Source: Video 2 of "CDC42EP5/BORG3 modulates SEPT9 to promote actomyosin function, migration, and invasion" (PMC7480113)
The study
The authors ask whether Borg proteins (Cdc42ep1 to Cdc42ep5), which bind septins, have a role in the movement and invasion of melanoma cells, using cultured cells and tumours in mice.

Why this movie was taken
It is one of a pair of intravital movies. Mouse 690.cl2 melanoma cells (from a Braf V600E model) in which Cdc42ep5 was knocked out by CRISPR, and which express plain GFP, were grown under the skin of nude mice. The companion movie shows the same knockout cells with GFP-Cdc42ep5 put back. The exposed tumour was imaged by two-photon microscopy in the anaesthetised mouse. Green: GFP, tumour cells. Magenta: second harmonic signal, collagen fibres. Left: whole field with two boxed areas; middle: those areas enlarged; right: motion analysis of the same areas, a fixed overlay of blue, green and red images from different time points (separate colours mean movement, white means no movement). The caption gives one image every 14 min for 2 h 45 min; no clock is printed. Scale bar 100 µm.

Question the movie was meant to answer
What shape do tumour cells without Cdc42ep5 have in a living tumour, and do they move, how and how fast?

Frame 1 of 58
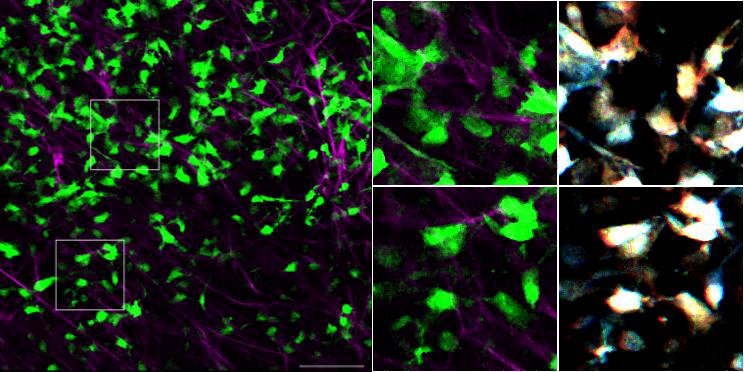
These melanoma cells sit in a living tumour under mouse skin, within a collagen mesh that they can grip, follow or squeeze through. Cytosolic GFP fills each cell and so reports its outline, not its septins or actin, while second harmonic signal shows the fibrillar collagen. Unlabelled host cells and vessels probably occupy some of the dark gaps.

In other work, melanoma cells move either as elongated cells that push out actin-driven protrusions and adhere to matrix, or as rounded, blebbing cells driven by strong actomyosin contraction (PMC4651903). Septins help organise actomyosin, and Borg proteins bind both septins and Cdc42 (PMC5134998). Removing Cdc42ep5 therefore asks whether this link is needed for cell shape and movement; a plausible expectation is weaker contractility, with fewer rounded, fast cells.

At the start, the knockout cells are crowded in one half of the field and sparser in the other, and many are angular, tapered or spindle-like rather than spherical, though compact ovoid cells are present. In the upper boxed area a long thin process lies along a collagen fibre between cells. One frame cannot show speed. The precomputed motion overlay shows mostly white bodies with narrow tinted rims in the lower area, and whole bodies tinted in place in the upper area. Neither pattern is a trail of displaced cells: the rims suggest small shifts, while a tinted body has probably changed brightness, by moving in depth or in focus, more than position.

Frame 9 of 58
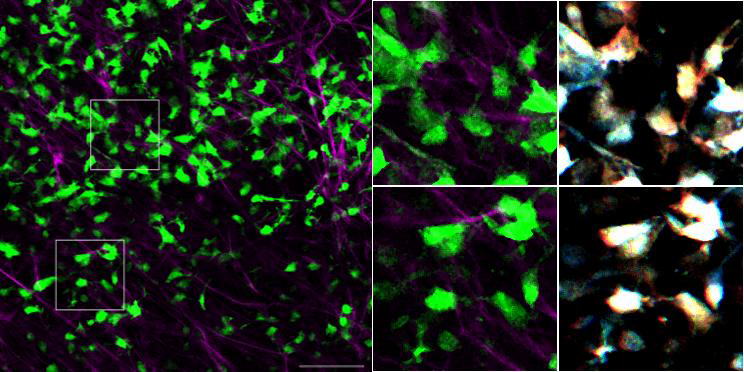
The knockout cells hold their positions over this first imaging step, shifting by less than about 1 µm, so any movement here is far slower than a cell length per step. The step is 14 min by the stated interval, or about 28 min if the seven images shown span the full 2 h 45 min. In both enlarged areas, the same cells keep the same neighbours and the same places beside the collagen. The large notched cell in the lower area stays against its fibre and keeps its side projection, and the angular cell at the edge of the upper area keeps its pointed corners. Such stable, cornered outlines would fit cells held by adhesions to matrix or neighbours, though GFP cannot show adhesions.

The clearest differences are in brightness. In the upper area the ovoid cell near its centre and the elongated cell above it both brighten, with more haze between the ovoid cell and a thin tip that was already there, while the large cell in the far corner and the long process along the collagen both dim. Cells gaining and losing signal together suggests a small shift in tissue depth, and I would not yet call any of this protrusion or retraction. No cell is seen blebbing or migrating away.

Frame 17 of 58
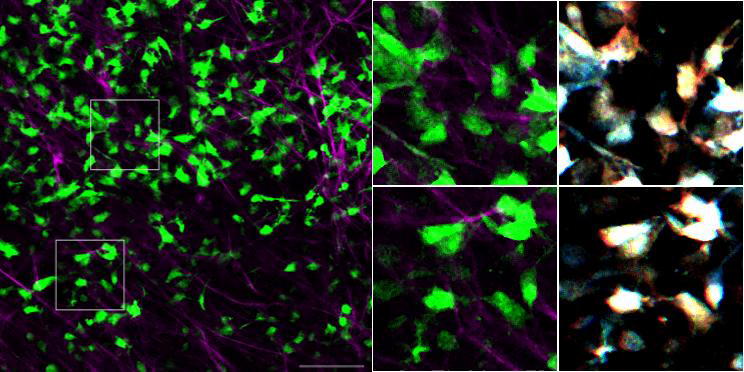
The knockout cells again stay where they are: after two imaging steps no cell in the enlarged areas has moved more than about 1–2 µm, and the collagen has shifted by nearly the same small amount, so the cells are being carried with their matrix rather than crawling through it. The angular cell at the edge of the upper area keeps its pointed corner, and the notched cell below still curves around its gap, with one lobe against the collagen fibre. Holding such asymmetric shapes this long argues against rapid blebbing, in which outlines would be expected to change within minutes, though sampling this sparse could miss brief blebs. Matrix or neighbour contacts probably hold these corners in place.

The long process in the upper area regains signal in its near half but keeps fading in its far half, where the collagen fibre beneath it stays equally clear. That could be withdrawal along the fibre or slow loss of focus. The haze above the ovoid cell has dimmed again, which favours a small focal shift over a growing protrusion. Low motility is therefore the consistent reading so far, but linking it to loss of Cdc42ep5 needs the companion movie.

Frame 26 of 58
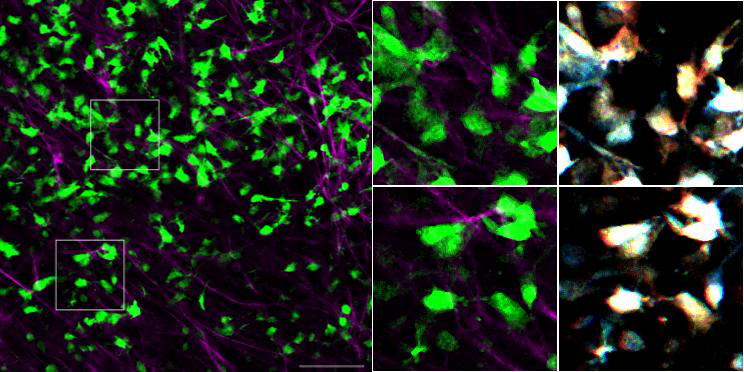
After three imaging steps the knockout cells are still anchored in place, altering brightness and margins far more than position. The notched cell keeps its hollow and its thin lower arm beside the collagen fibre, so this shape lasts far longer than a bleb. A static outline need not mean an inactive cortex: the cells may be balancing actomyosin tension against their attachments, but cytosolic GFP cannot report force.

The clearest candidates for protrusion lie outside the enlarged areas. In the crowded half, a large bent cell now shows a straight, tapering process that reaches a collagen fibre, where only a faint streak lay before. Just below the lower boxed area, a small round cell is spreading away from its bright neighbour and becoming two-lobed. Both fit slow edge extension, although signal arriving from another depth could contribute.

Inside the lower area, the faint beaded strand between two neighbouring cells is as visible as at the start, so it is a stable process and not a new one, and neither cell body has moved along it. In the upper area the ovoid and elongated cells brighten while the neighbour's lower end and the far half of the long process fade, opposite changes that fit slight tilt or depth drift better than coordinated protrusion and retraction.

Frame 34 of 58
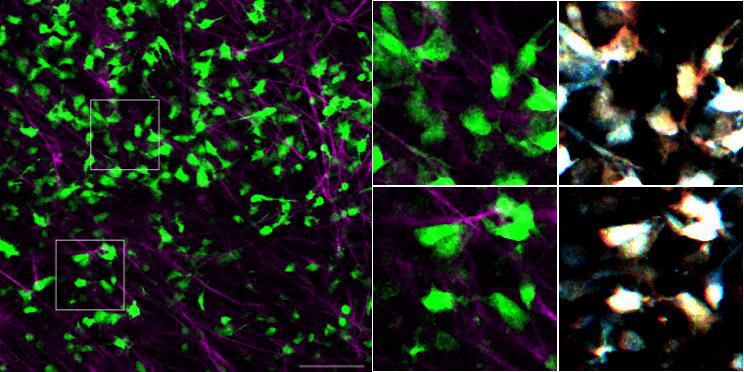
The tissue makes its largest single change of the sequence here, yet the knockout cells keep their places and neighbours. Across the upper area whole cells fade or brighten where they stand: the large corner cell dims and its bridge to a neighbour is almost lost, the far half of the long process has faded from the collagen fibre it lay on, and the elongated cell, the cell beside the corner cell and the ovoid cell brighten. Collagen changes more than usual as well, so a step in depth is the simplest explanation, with cells on one side leaving the focal plane as others enter it. In the lower area the branched cell's upper arm fades in the same step, which therefore need not be retraction. The notched cell still wraps its hollow with the same lobe and lower arm. Contours this durable fit cells held by matrix or neighbours, with too little net force or polarity to pull the cell body forward, though that mechanism is a guess.

A faint spur now shows beside the ovoid cell, with a hazy patch beneath it, and a weak line begins to run from the elongated cell toward the spur. Outside the enlarged areas, the bent cell's straight process is stronger, about 20 µm long, and still crosses the collagen fibre, while its body stays put. If these extensions are real, the cells can still push out edges without translocating.

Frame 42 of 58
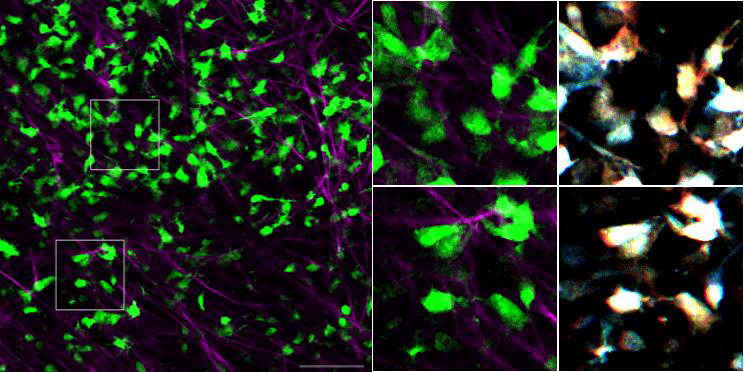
After five imaging steps the knockout cells are still holding their ground, with the same neighbours and no cell body displaced through the collagen in either enlarged area. The notched cell keeps its lobe on the collagen fibre and its lower arm around the hollow, so its grip on its surroundings, if that is what shapes it, outlasts anything expected of a bleb. The fine process that left its far corner at the start has faded almost away, which could be withdrawal or loss of focus.

The spur beside the central ovoid cell of the upper area is about as bright as before but looks separate from that cell, and a faint line now runs to it from the lower end of the bright elongated cell above. It probably belongs to a fine process of the elongated cell. The link between the elongated cell and its tapered neighbour strengthens most in this step. This could be slow process extension. However, the large cell at the opposite corner dims further, so depth drift is still in play. Below the lower boxed area, the small two-lobed cell keeps widening away from its neighbour, the best case of slow spreading in the field.

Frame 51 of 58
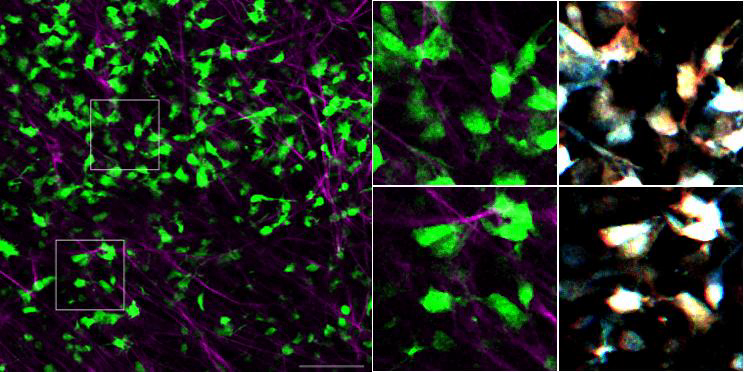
The knockout cells have not travelled by this last image of the sequence; measured against the collagen around them, bodies in the enlarged areas lie within about 3 µm of where they began. Thin processes at their edges change more than the bodies do. In the upper area, the strand from the lower end of the bright elongated cell is now clearer and longer-looking, reaching down beside the ovoid cell, although it is still faint and uneven. The elongated cell's body has not followed it, which would fit probing of the matrix without enough traction or contraction to pull the body forward.

The link between the elongated cell and its tapered neighbour hardly changes in this step, while the hazy patch below the ovoid cell sharpens and tapers. Slight depth drift could do both. Below the lower boxed area, the small two-lobed cell has its outer edge about 10 µm beyond its starting point, of which 3–5 µm is shared tissue shift, so it has spread by part of a cell width at most. The notched cell keeps its hollow and its collagen-associated lobe, so these slow, angular shapes have now lasted the whole recording.

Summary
These Cdc42ep5-knockout melanoma cells live crowded in a collagen mesh. To travel, they would have to convert protrusion, adhesion or actomyosin contraction into movement of the cell body. Over the recording they mostly did not. The movie shows seven images, and through all of them angular, tapered and ovoid cells in both enlarged areas kept their places and neighbours. The whole tissue slid by 2–3 µm in the enlarged areas, and cells and collagen slid together. The notched cell curved around its hollow beside a collagen fibre from first image to last. Change was limited mainly to brightness, margins and thin processes. The largest step, between the fourth and fifth images, dimmed the large corner cell, its bridge and the far half of the long process while nearby cells brightened in place, which points to a shift in depth rather than to coordinated retraction and protrusion. Matrix and neighbour contacts probably hold the cells, with too little polarised force to advance them, but neither adhesion nor force was measured.

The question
The movie answers most of it. Knockout cells are mixed in shape: many angular, tapered or spindle-like, some compact and ovoid. By coarse outlines, which merge some touching cells, about a third are nearly round and about 30% are more than twice as long as wide. Movement is mainly slow change in edges and fine processes, with no sustained blebbing or migration seen. Bodies in the enlarged areas stayed within about 3 µm of their place in the collagen, a net speed below about 0.02 µm/min if the seven images span 2 h 45 min, or 0.04 µm/min if they are 14 min apart; the file cannot decide between these. Across the field, nine in ten of about 145 followed positions shifted 3 µm or less and none more than 8 µm. The motion overlay agrees: white bodies or bodies tinted in place, not trails. In the companion movie, followed the same way, one in ten positions shifted about 15 µm or more, part of it shared tissue drift, and one compact cell left its neighbour and moved about 20 µm in three steps. That contrast supports a need for Cdc42ep5 in movement, but it rests on one field each, the coarse outlines did not clearly separate the shapes, and brief blebs could be missed.

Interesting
First, some cells appear to extend without moving. The elongated pair in the upper area gains a stronger link and a fine strand from frame 34 to 51; a bent cell in the crowded half shows a straight process, about 20 µm long, meeting a collagen fibre from frame 26; and a small cell below the lower area spreads and becomes two-lobed, advancing its edge by about 6–8 µm beyond tissue shift. This could mean that protrusion is uncoupled from body traction. I am moderately sure of the changes, less of their cause, since depth drift brightens cells in the same places; volumetric imaging with F-actin and myosin reporters would test it.

Second, the small branched cell low in the lower area loses its long upper arm gradually between frames 26 and 51. Its side tips were present from the start and fade too, as do the cells around it, so loss of focus is the likelier reading and confidence in real retraction is low. A membrane marker and faster z-stacks would help.

Third, the collagen fibre between the notched cell and its neighbour brightens by about 60% from frame 1 to frame 51, while a fibre in the upper area fades. The cells could be tensing or aligning it, but drift is at least as likely, so confidence is low. Tracking fibres in three dimensions, then cutting the fibre with a laser or inhibiting myosin, would distinguish these.

